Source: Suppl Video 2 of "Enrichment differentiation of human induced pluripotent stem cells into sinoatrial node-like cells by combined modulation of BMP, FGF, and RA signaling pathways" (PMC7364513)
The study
The authors differentiate human induced pluripotent stem cells (hiPSC, line LHpb-YaabC3) on Matrigel toward heart muscle cells with the GiWi protocol: a GSK3 inhibitor (CHIR99021) from day 0 for 24 h, then a Wnt inhibitor (IWP2) from day 3 for 48 h. They then test how changing BMP, FGF and retinoic acid signalling affects which heart cell subtypes form.

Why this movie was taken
It is the comparison for the GiWi cultures in the basic check of the differentiation procedure. It shows hiPSC left to differentiate spontaneously, without GiWi treatment. The companion video of GiWi-treated cells is from day 21; the day is not stated for this one, but is probably similar. Single panel, transmitted light, no fluorescent marker or stain described; colours carry no label information. The frames show a round field of view with dark surroundings, and the field shifts slightly between first and last frames. No clock, labels or scale bar; frame interval and magnification are not stated. Many frames are repeats.

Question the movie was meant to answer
Is there any spontaneous contractile movement in this culture, and if so, where and how much?

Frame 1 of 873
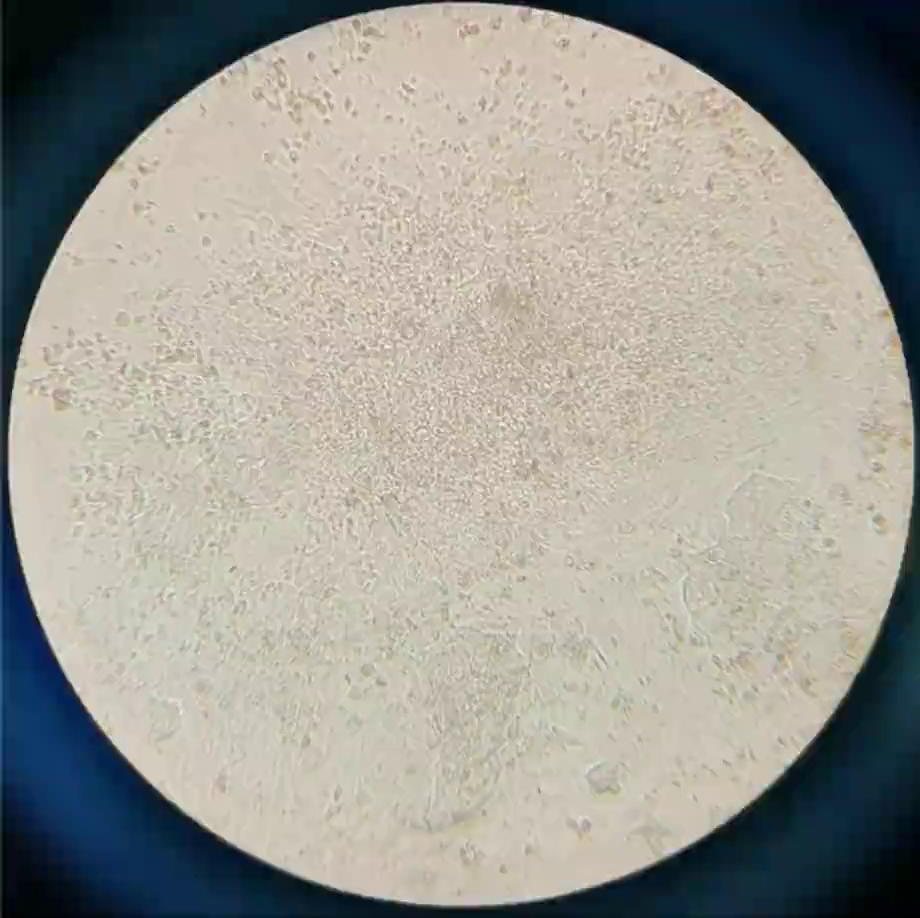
These are human induced pluripotent stem cells left to differentiate without instruction, so each neighbourhood has probably followed whatever local Wnt, BMP and Nodal signals its own cells produced; no marker shows how many have left pluripotency. In GiWi cultures, CHIR99021 blocks GSK3 and stabilises β-catenin, driving cells toward mesoderm; IWP2 then blocks Wnt secretion so that mesoderm can become cardiac. Without that on-then-off sequence, cardiomyocytes usually arise rarely and in patches, among other lineages. Any that mature would reveal themselves by beating: calcium released in each cell shortens its sarcomeres, and gap junctions spread the excitation, so a connected patch twitches in rhythm and tugs on passive neighbours.

The culture is already heterogeneous, as expected of undirected differentiation. Cells are packed, and probably layered, in a broad central mound that grades into a thinner, flatter sheet where some look elongated, perhaps stromal. Nearby, a few patches have sharp curved borders, possibly folds or edges of compact tissue. Rounded, separate cells cluster around the periphery; many are probably dying or loosely attached, though nothing here tests viability. Without a marker, shape cannot identify cardiomyocytes, and one frame cannot show beating. The test is whether any patch shortens and relaxes repeatedly relative to its neighbours, rather than shifting with the whole field.

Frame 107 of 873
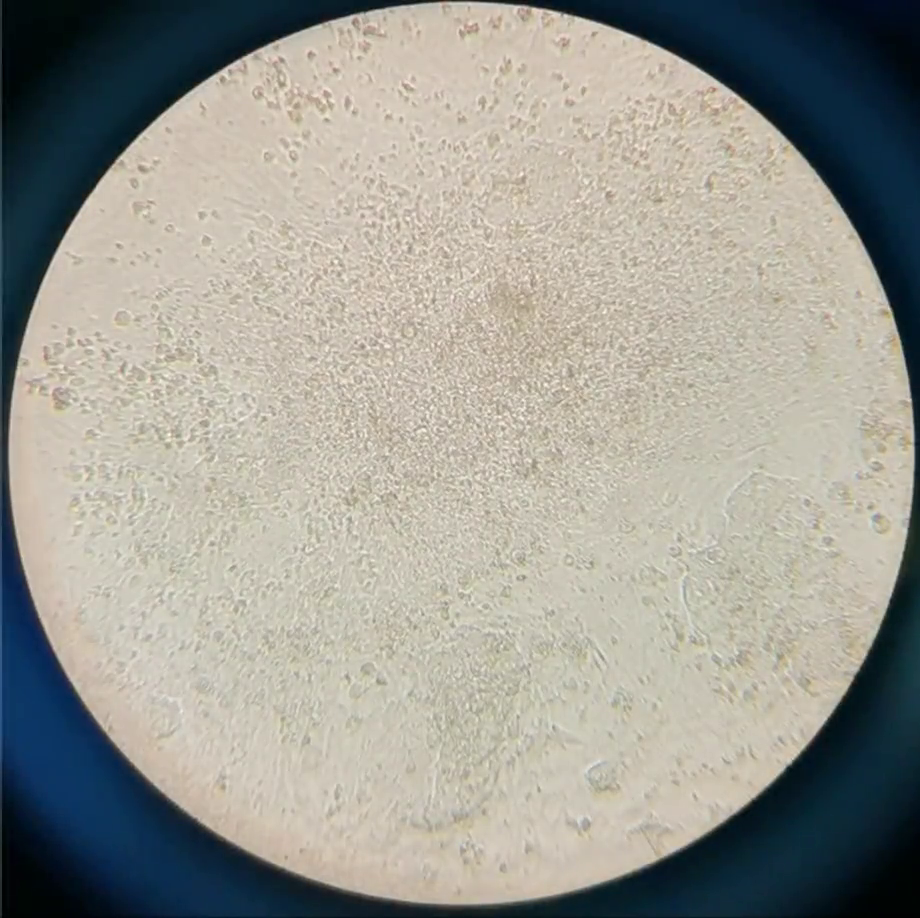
The culture stays mechanically quiet: no patch shortens and relaxes against its neighbours at any point in this interval. The central mound, the flatter sheet and the curved tissue borders keep the same spacing, and even the rounded peripheral cells hold their places, so no contracting tissue is visibly tugging or jostling them. Fine detail becomes crisper over mound and sheet alike, by about a quarter to a third, so this is image quality and not thickening cells.

This fits a culture in which few or no cells here have built a working contractile apparatus, probably because no timed Wnt activation and inhibition steered them through cardiac mesoderm. It does not exclude cardiomyocytes: immature cells may express cardiac genes before their sarcomeres can move tissue. A slow pacemaker could also pause between beats; single hiPSC-derived cardiomyocytes in other work rested for up to about 4 seconds (PMC3984432), close to the length of this interval at ordinary video rate. A very weak twitch would be hardest to see in the softer early part.

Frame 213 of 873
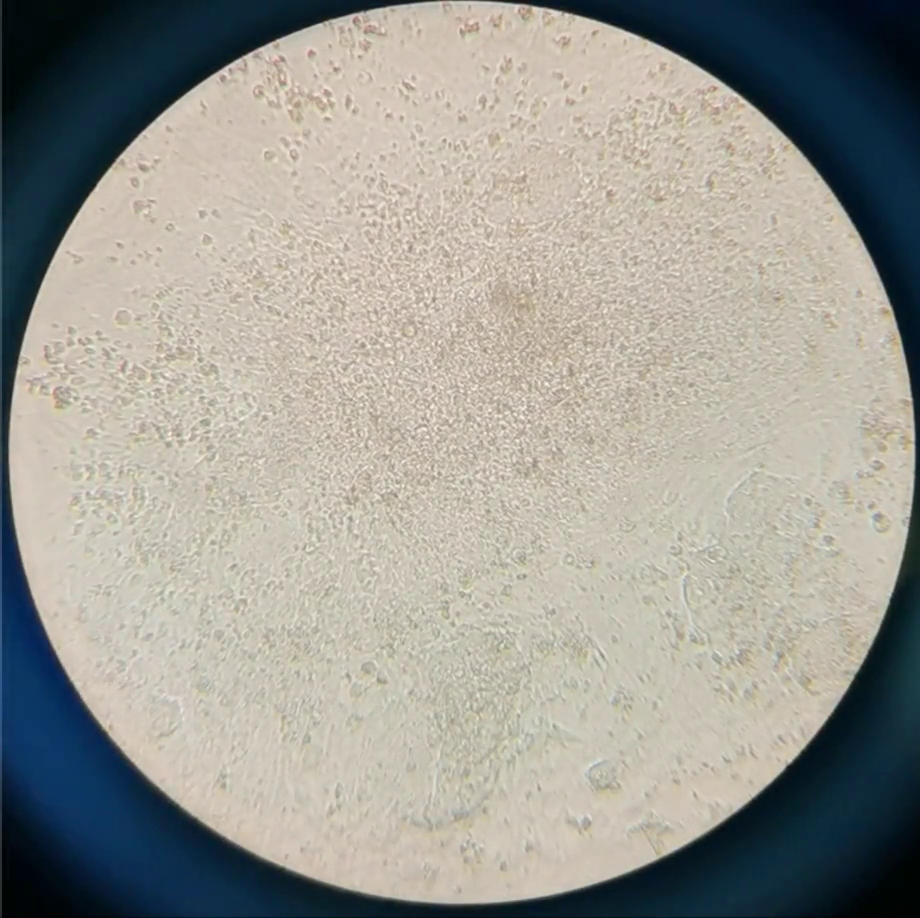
The culture remains mechanically quiet: no group of cells shortens and relaxes, either in the dense mound or in the sheet around it. The elongated cells and curved tissue borders should act as strain gauges, because a beating patch would pull on whatever adheres to it, yet they keep their shape and spacing throughout. The light over one margin dims and recovers without displacing cells relative to one another, so it is no sign of contraction.

This second still interval strengthens the case against a large, well-coupled beating area here. A contraction and relaxation took about 0.4 to 1 second in single hiPSC-derived cardiomyocytes studied elsewhere (PMC3984432), so at ordinary video rate one in this interval should have been seen. A small or weak focus buried in the mound could still go unnoticed. The unchanged positions say little about growth or migration, which are probably too slow to register in a short recording.

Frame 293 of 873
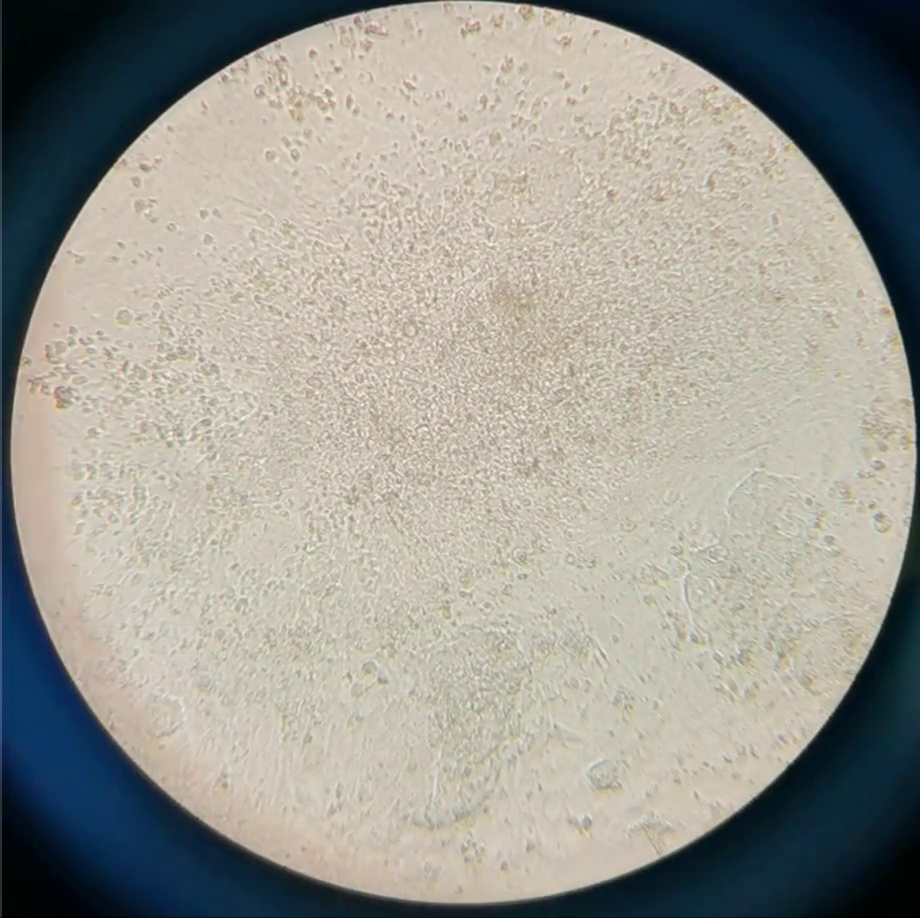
The culture still shows no beating: neither the dense mound nor the thinner sheet shortens and recovers, and the elongated cells, curved borders and loosely clustered rounded cells keep their spacing. The shading that deepens along one margin is uneven illumination, since the cells beneath it do not move.

Stillness here means no visible cyclic contraction, not an absence of force. Adherent cells of most lineages hold steady tension through non-muscle actomyosin anchored at focal adhesions, and the elongated cells probably do so too. Such tension is sustained, whereas a cardiomyocyte's calcium transients would shorten its sarcomeres and release them again with each beat. This interval therefore adds modest support for the lack of a large, coupled beating patch, but cannot tell whether cardiomyocytes are absent, too immature, or simply quiescent.

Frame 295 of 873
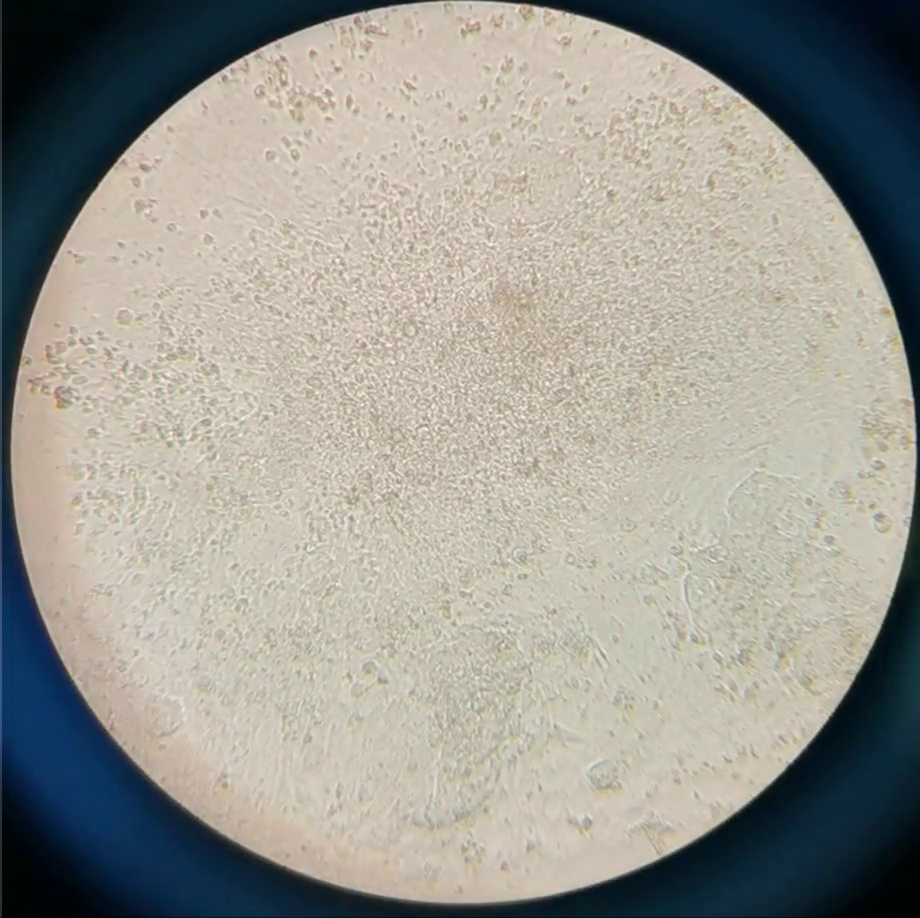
The culture shows no contraction across these two closely spaced moments. The rounded cells beside the dense mound, the thinner sheet and the mound's edge all keep their relative positions, and the slight change in shading and fine texture near the margin moves no cells.

Such a close pair could catch a beat in progress: single hiPSC-derived cardiomyocytes studied elsewhere took about 0.4 to 1 second to shorten and relax (PMC3984432). At ordinary video rate this pair spans under a tenth of a second, only a sliver of any beating cycle, so a resting phase between beats, or a brief hold near peak shortening, would look the same. This adds little to the case against beating.

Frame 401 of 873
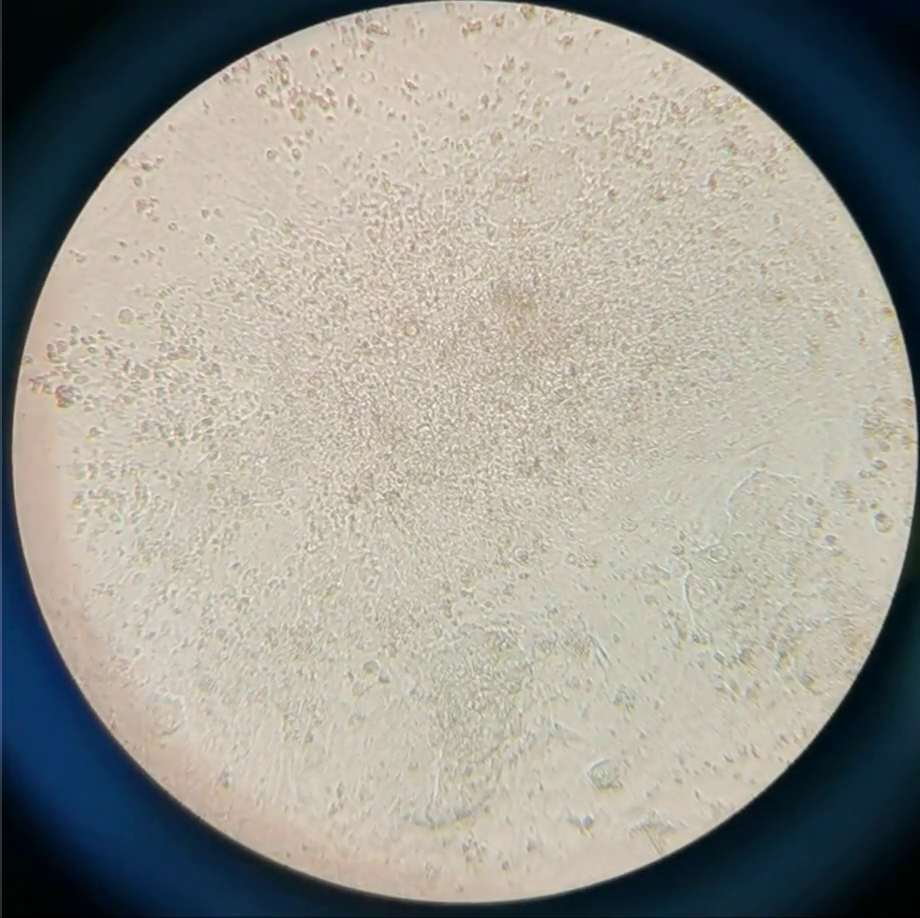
The culture again shows no cyclic shortening: throughout this interval the mound, the elongated cells and the curved tissue borders keep their relative positions, apart from a very slight shift shared by the whole field. A contraction would instead draw cells toward a local focus and then let them return. The shading near the margin fades and returns without moving any cells, so it is not a beat.

At ordinary video rate the interval lasts about four seconds, several times longer than a contraction and relaxation in hiPSC-derived cardiomyocytes, so a large patch beating at a usual rate would have been seen. A very slow pacemaker could rest that long. The rounded cells also stay in their clusters, so they are probably resting on or weakly attached to the sheet rather than floating freely. If so, they would be carried along by strong beating beneath them. The cause of the stillness, whether absent, immature or quiescent cardiomyocytes, remains open.

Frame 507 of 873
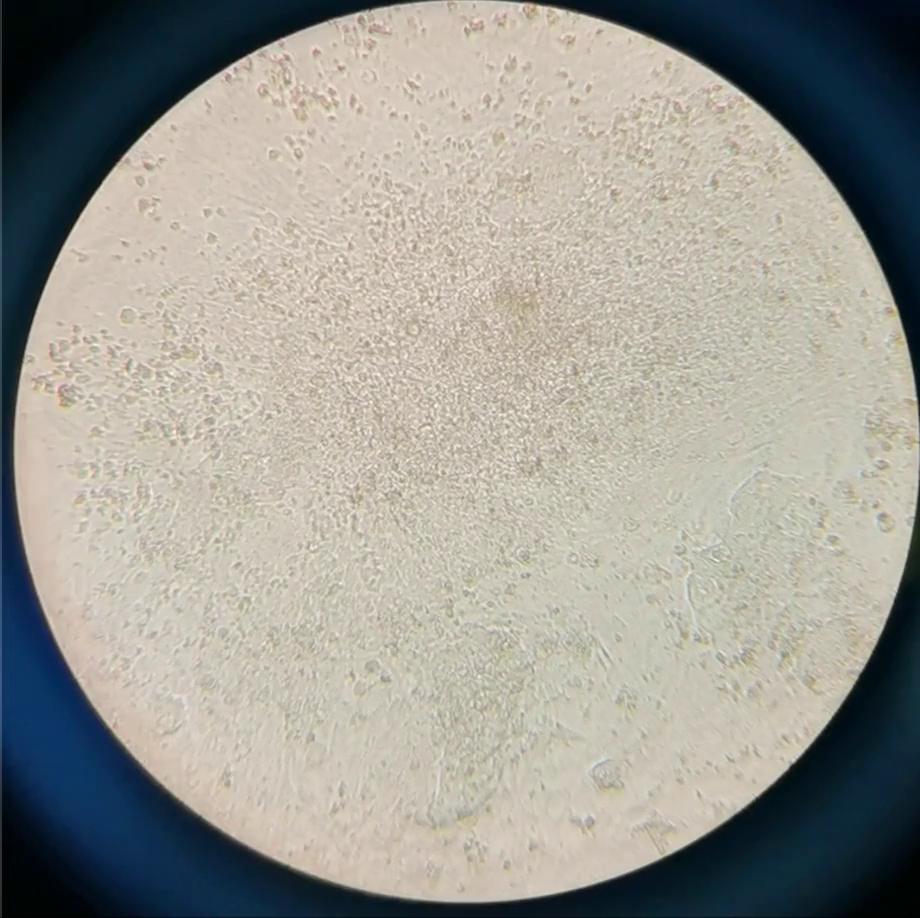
The culture still shows no beating. The mound, the elongated cells and the clustered rounded cells keep their spacing throughout, and the small displacement is shared by the field and its rim, so no tissue is pulling on its neighbours. As the shading over one margin lightens, the rounded and elongated cells there become easier to see but stay in place, so this previously obscured part of the sheet shows no contraction either.

A beating patch should strain tissue unevenly, most at its own cells and less with distance through cell junctions and matrix; no such gradient appears. This agrees with the earlier intervals but adds little about weak or infrequent twitches. Whether the missing Wnt sequence explains the quiet is an inference: this movie alone cannot show the cause, and the comparison with GiWi-treated cultures has to test it.

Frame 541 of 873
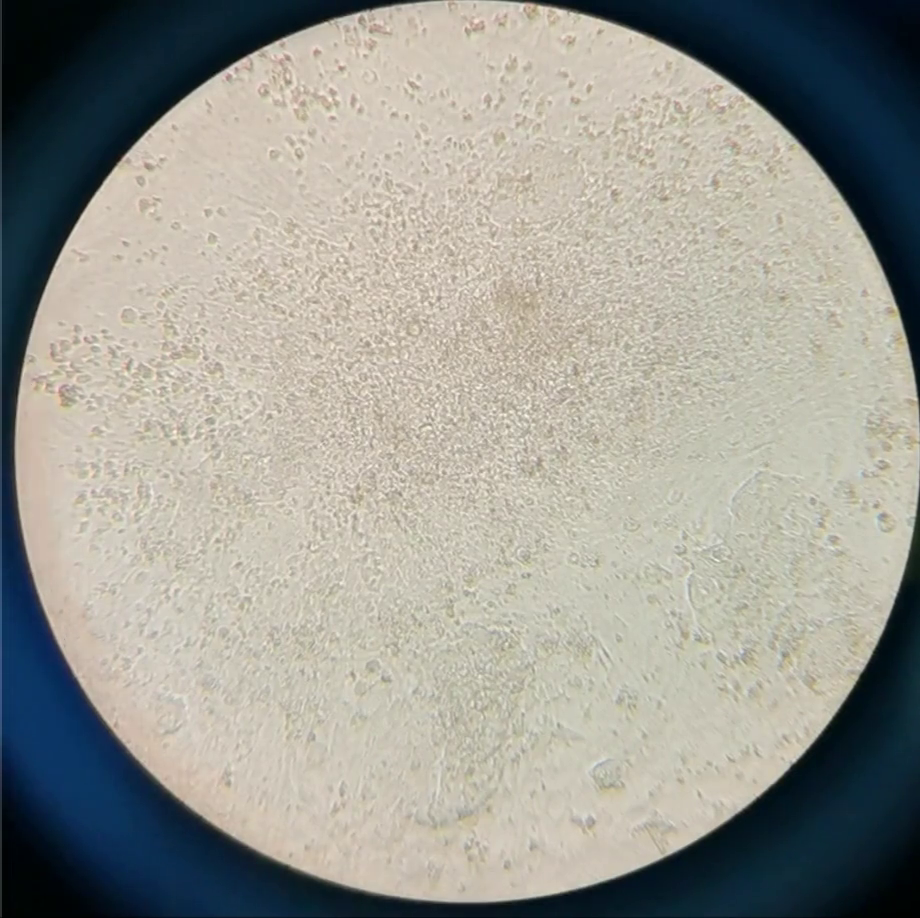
The culture stays still through this short stretch: the rounded cells beside the mound, the elongated cells and the mound's edge keep their spacing throughout, with no patch drawing inward and relaxing.

If the movie plays near ordinary video rate, which is not stated, the stretch lasts a little over one second. Single hiPSC-derived cardiomyocytes studied elsewhere took about 0.4 to 1 second to shorten and relax, and beat roughly 12 to 66 times a minute (PMC3984432). A large patch beating around once per second would therefore have been caught shortening, whereas a slower pacemaker could rest throughout. The evidence weighs a little more against fast, well-coupled beating, but does not distinguish missing cardiomyocytes from sparse, immature or slowly paced ones.

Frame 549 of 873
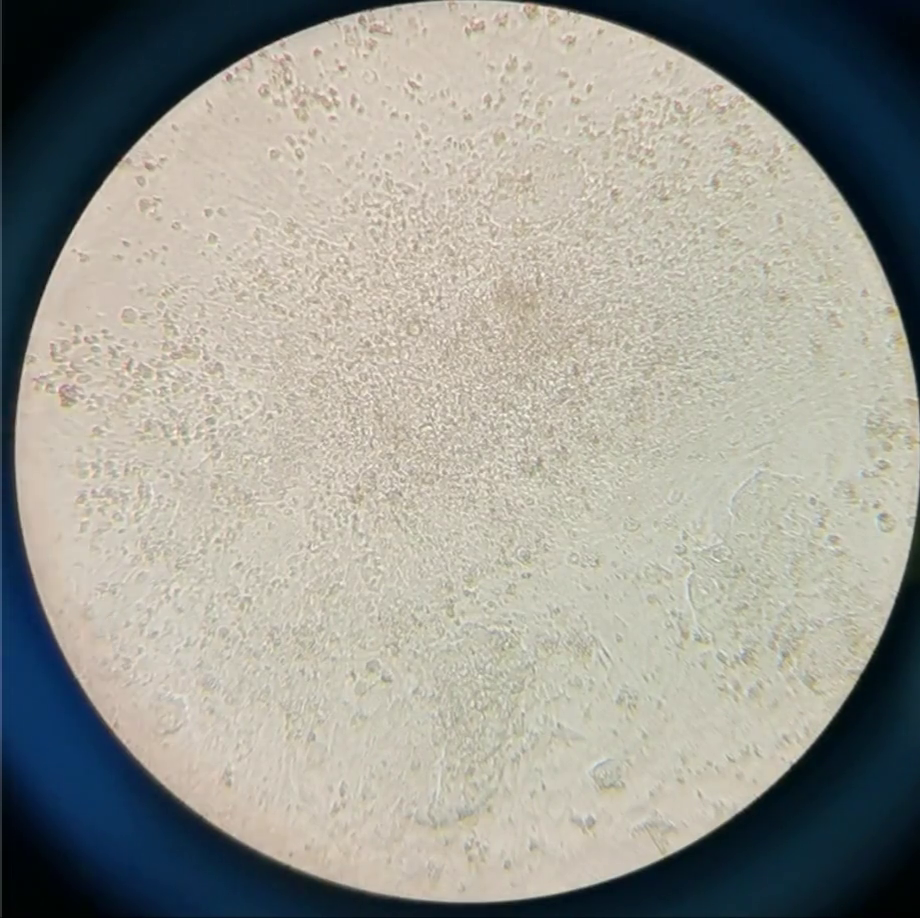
The culture remains still over these few frames: the clustered rounded cells beside the mound, the thinner sheet and the mound's edge keep their spacing at each moment. The margin beneath the rounded cells darkens briefly and recovers, a single dip that could be mistaken for a twitch, but the cells there are not drawn together and released, so this is flickering illumination and not contraction.

So brief a stretch, probably a fraction of a second at ordinary video rate, could fall entirely within the diastolic pause of a slow pacemaker. It rules out only a contraction large enough to see at these particular moments, and leaves open whether cardiomyocytes are absent, immature or resting.

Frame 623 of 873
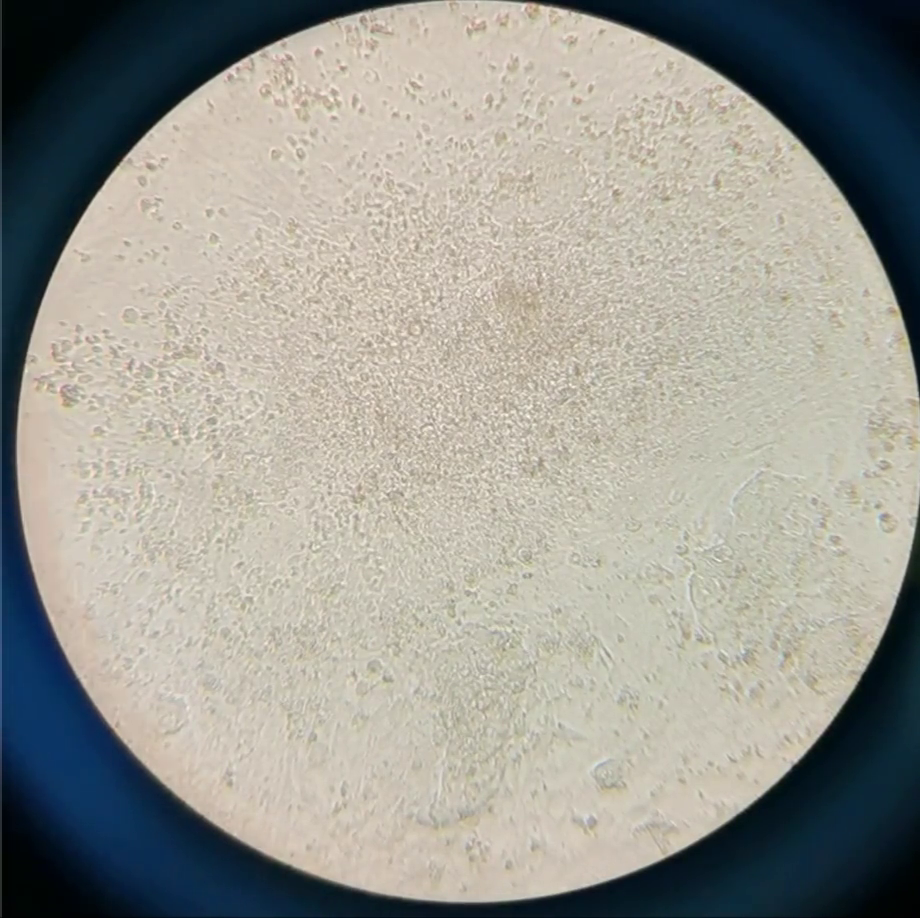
The culture still shows no beating: the dense mound, the compact patches with curved borders and the rounded cells beside the mound keep their spacing throughout. A tiny displacement carries the cells along with the edge of the field, so the camera moved and no tissue shortened.

The compact patches deserve attention because, in other hiPSC cultures, spontaneous beating often appears in dense, raised areas, where cardiomyocytes sit close enough to couple through gap junctions and pull together. Here their borders neither draw inward nor recoil, so density alone does not mark them as cardiac; they could equally be epithelial folds or other compact lineages. If playback is near video rate, this stretch lasts about two to three seconds, long enough for a patch beating once per second to contract more than once, which modestly strengthens the case against regular, large-scale beating. Weak or infrequent twitches remain possible.

